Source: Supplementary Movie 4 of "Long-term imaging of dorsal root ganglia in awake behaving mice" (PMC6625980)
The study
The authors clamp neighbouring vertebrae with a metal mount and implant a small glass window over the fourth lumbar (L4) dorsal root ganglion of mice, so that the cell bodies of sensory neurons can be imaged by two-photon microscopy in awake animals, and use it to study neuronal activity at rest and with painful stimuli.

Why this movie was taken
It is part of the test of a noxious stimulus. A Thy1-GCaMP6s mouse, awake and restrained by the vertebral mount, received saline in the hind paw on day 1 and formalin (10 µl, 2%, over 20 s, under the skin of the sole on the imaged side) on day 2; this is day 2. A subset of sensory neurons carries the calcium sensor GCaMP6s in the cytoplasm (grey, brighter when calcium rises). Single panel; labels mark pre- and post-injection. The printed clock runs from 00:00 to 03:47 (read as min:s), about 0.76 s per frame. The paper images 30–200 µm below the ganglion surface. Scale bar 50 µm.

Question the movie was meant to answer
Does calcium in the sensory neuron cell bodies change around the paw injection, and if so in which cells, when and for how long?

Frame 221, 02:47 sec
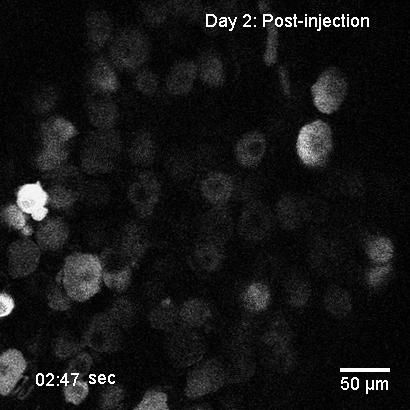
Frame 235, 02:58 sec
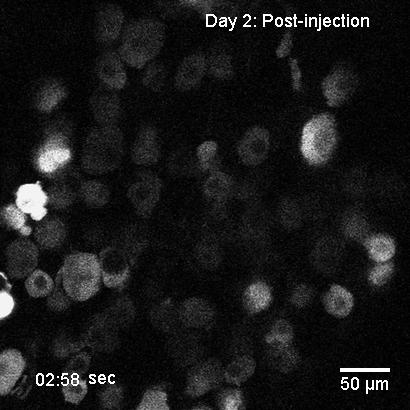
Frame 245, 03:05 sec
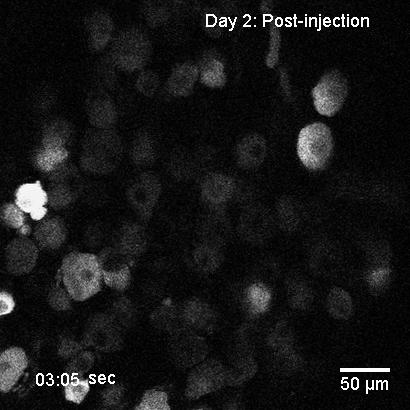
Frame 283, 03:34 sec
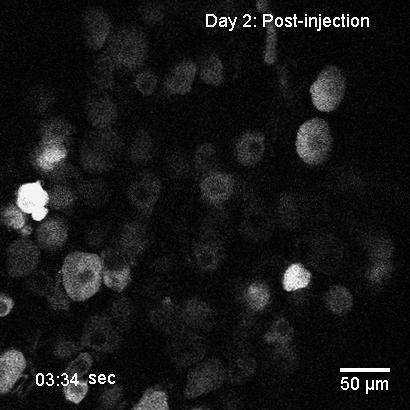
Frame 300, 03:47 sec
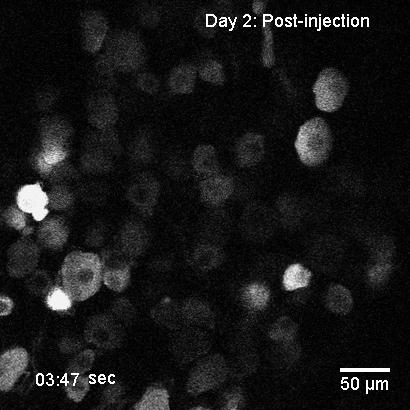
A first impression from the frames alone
A neuron silent during injection is recruited late, with a brief flare 20 s before a sustained response. Seen: almost invisible until a flare at 03:00-03:01, dim again, then a climb over about four seconds from 03:20 and bright to 03:47. Large-cell nucleus and nearby rings keep their profiles. Inference: a latency over two minutes with sustained drive would suit slow spread of formalin, tissue mediators or a previously insensitive ending being recruited; the brief flare may be an early threshold crossing. It starts about 20 s before the relapse of the other sustained neuron, so two cells enter a new mode late in the movie.

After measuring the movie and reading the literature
Late-firing nerve cell already plotted in paper
One sensory neuron ignored the formalin injection, flickered once, and about 2 min 40 s after injection began lit up strongly; this is real, but the paper already plots it as example cell 1, and the same cell had answered the saline needle the day before.

The event is real, in one cell of 44 sampled. The cell sits at 17 ± 2 grey levels for three minutes, including the formalin injection. At frames 238-239 it flares to 40 and decays over about 3 s. From frame 264 to 265 it jumps from 17 to 90, reaches 189 by frame 270 and stays high to the end. The flare has the outline of the later bright cell (r = 0.87; earlier frame pairs 0.01 ± 0.23, maximum 0.68). The dim neighbour touching it rises only by 5-6 levels and the image does not shift at the flare, so it did not drift into focus. The first reader's timing is right, except that the climb begins with a one-frame step.

The cause is untested, and one comparison speaks against a formalin-specific effect: a clear delayed plateau occurs in 1 of 44 cells with formalin and 1 of 46 with saline, in different cells. A broader count of late first responders favours formalin (9 of 44 against 2 of 46), but three of those checked had brief injection responses, so I set it aside.

The reading as a newly recruited ending does not fit. In the saline movie the day before, this cell lights up at needle entry (32 to 97) and fades in about 3 s. Nor do two cells enter a new mode: the other sustained cell had already given its flat bright response at the formalin injection and at the saline needle.

The paper plots the event. Fig. 4a marks this neuron as cell 1, identified by its neighbours. Its formalin trace is flat at injection, then rises to a large plateau about 160 s after injection begins, against about 162 s in the movie. The trace shows what the clip cuts off: return to baseline about 45-50 s after onset, without another bout. The saline trace shows the needle transient and no late plateau. Passages read do not comment on the delay; the flare is hidden by another trace. Figs 3, 5 and 6 do not show it.

My account is one delayed, self-ending bout in a needle-responsive neuron. Seen: timing, size, identity with cell 1, no late plateau in this cell under saline. Inferred: that formalin caused it, and why it was late. Movement remains possible, as both events follow image jumps, but 41% of post-injection frames do. Imaging has already reported neurons becoming responsive after a mediator (PMC5106201). The finding is genuine but already displayed, so I score it low.

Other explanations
1. Focus drift: about 2%. Against: small change in the touching neighbour, steady shift and ring profile, large one-frame step.
2. Spontaneous or movement-triggered bout unrelated to formalin: about 40%. For: saline cell (63,125) has a delayed 18-frame, 3.7x plateau from frame 81. Flare and onset both fall within 5 frames after an image jump, but 41% of post-injection frames do, so two hits are about a 1-in-6 coincidence and the timing test is uninformative. Against: similar jumps at 192-193, 203-204 and 213-215 give no comparable event.
3. Slow spread of formalin or mediators as the reason for the delay: about 35%; not testable here.
4. Unsilencing of a wholly insensitive ending: under 5%, given the day-1 needle response.
5. Two cells entering a new mode together: under 5%. Cell (58,301) gave the same flat response at the formalin injection and at the saline needle the day before.
6. Flare as an early threshold crossing: cannot tell from one flare.

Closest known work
PMC6625980 (opened): nearest, the same cell and event, plotted in Fig. 4a,b. Left as new: only the small flare 20 s before and a spoken statement of the delay.
PMC12247137 (opened, passages): two-photon L4 imaging for 11 min after 2% formalin, ignoring the first minute to exclude needle effects; no single-cell latency seen.
PMC5106201 (opened, passages): 36 of 75 previously unresponsive neurons responded after prostaglandin E2; different mediator, evoked stimuli.
PMC5117853 (opened, passages): inflammatory soup changes mechanical sensitivity; silent afferents that gained it were rare.
PMC2681449 (opened, passages): formalin drives C fibres through TRPA1; latency not found in passages.
PMC11017743 (opened, passages): spontaneous ganglion activity in inflammation; GCaMP6 saturates at low rates, so plateau height does not give firing rate.
PMC11058805 and PMC10076432: search abstracts only.

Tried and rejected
Drift or focus entry: rejected. Duplicate frames and clipping: none.
Blips at frames 104, 113, 201, 204: 104 and 113 coincide with a bright lower neighbour; 204 lies on a movement jump and reaches 23, so a weak earlier event there is not fully excluded.
Count of cells whose first response of 3 s or more came after the injection window: 9 of 44 with formalin, 2 of 46 with saline (Fisher p = 0.025). I do not use it as evidence for late recruitment: of three formalin cells from that list checked in a check, all three show some rise at frame 52, missed because of short duration or a variable baseline. The count also missed the long saline response of cell (60,299), which a check shows plainly (35 to 240).
Movement timing: uninformative.
Sustained-event detector of a check also picks up edges and labels; not used for rates.

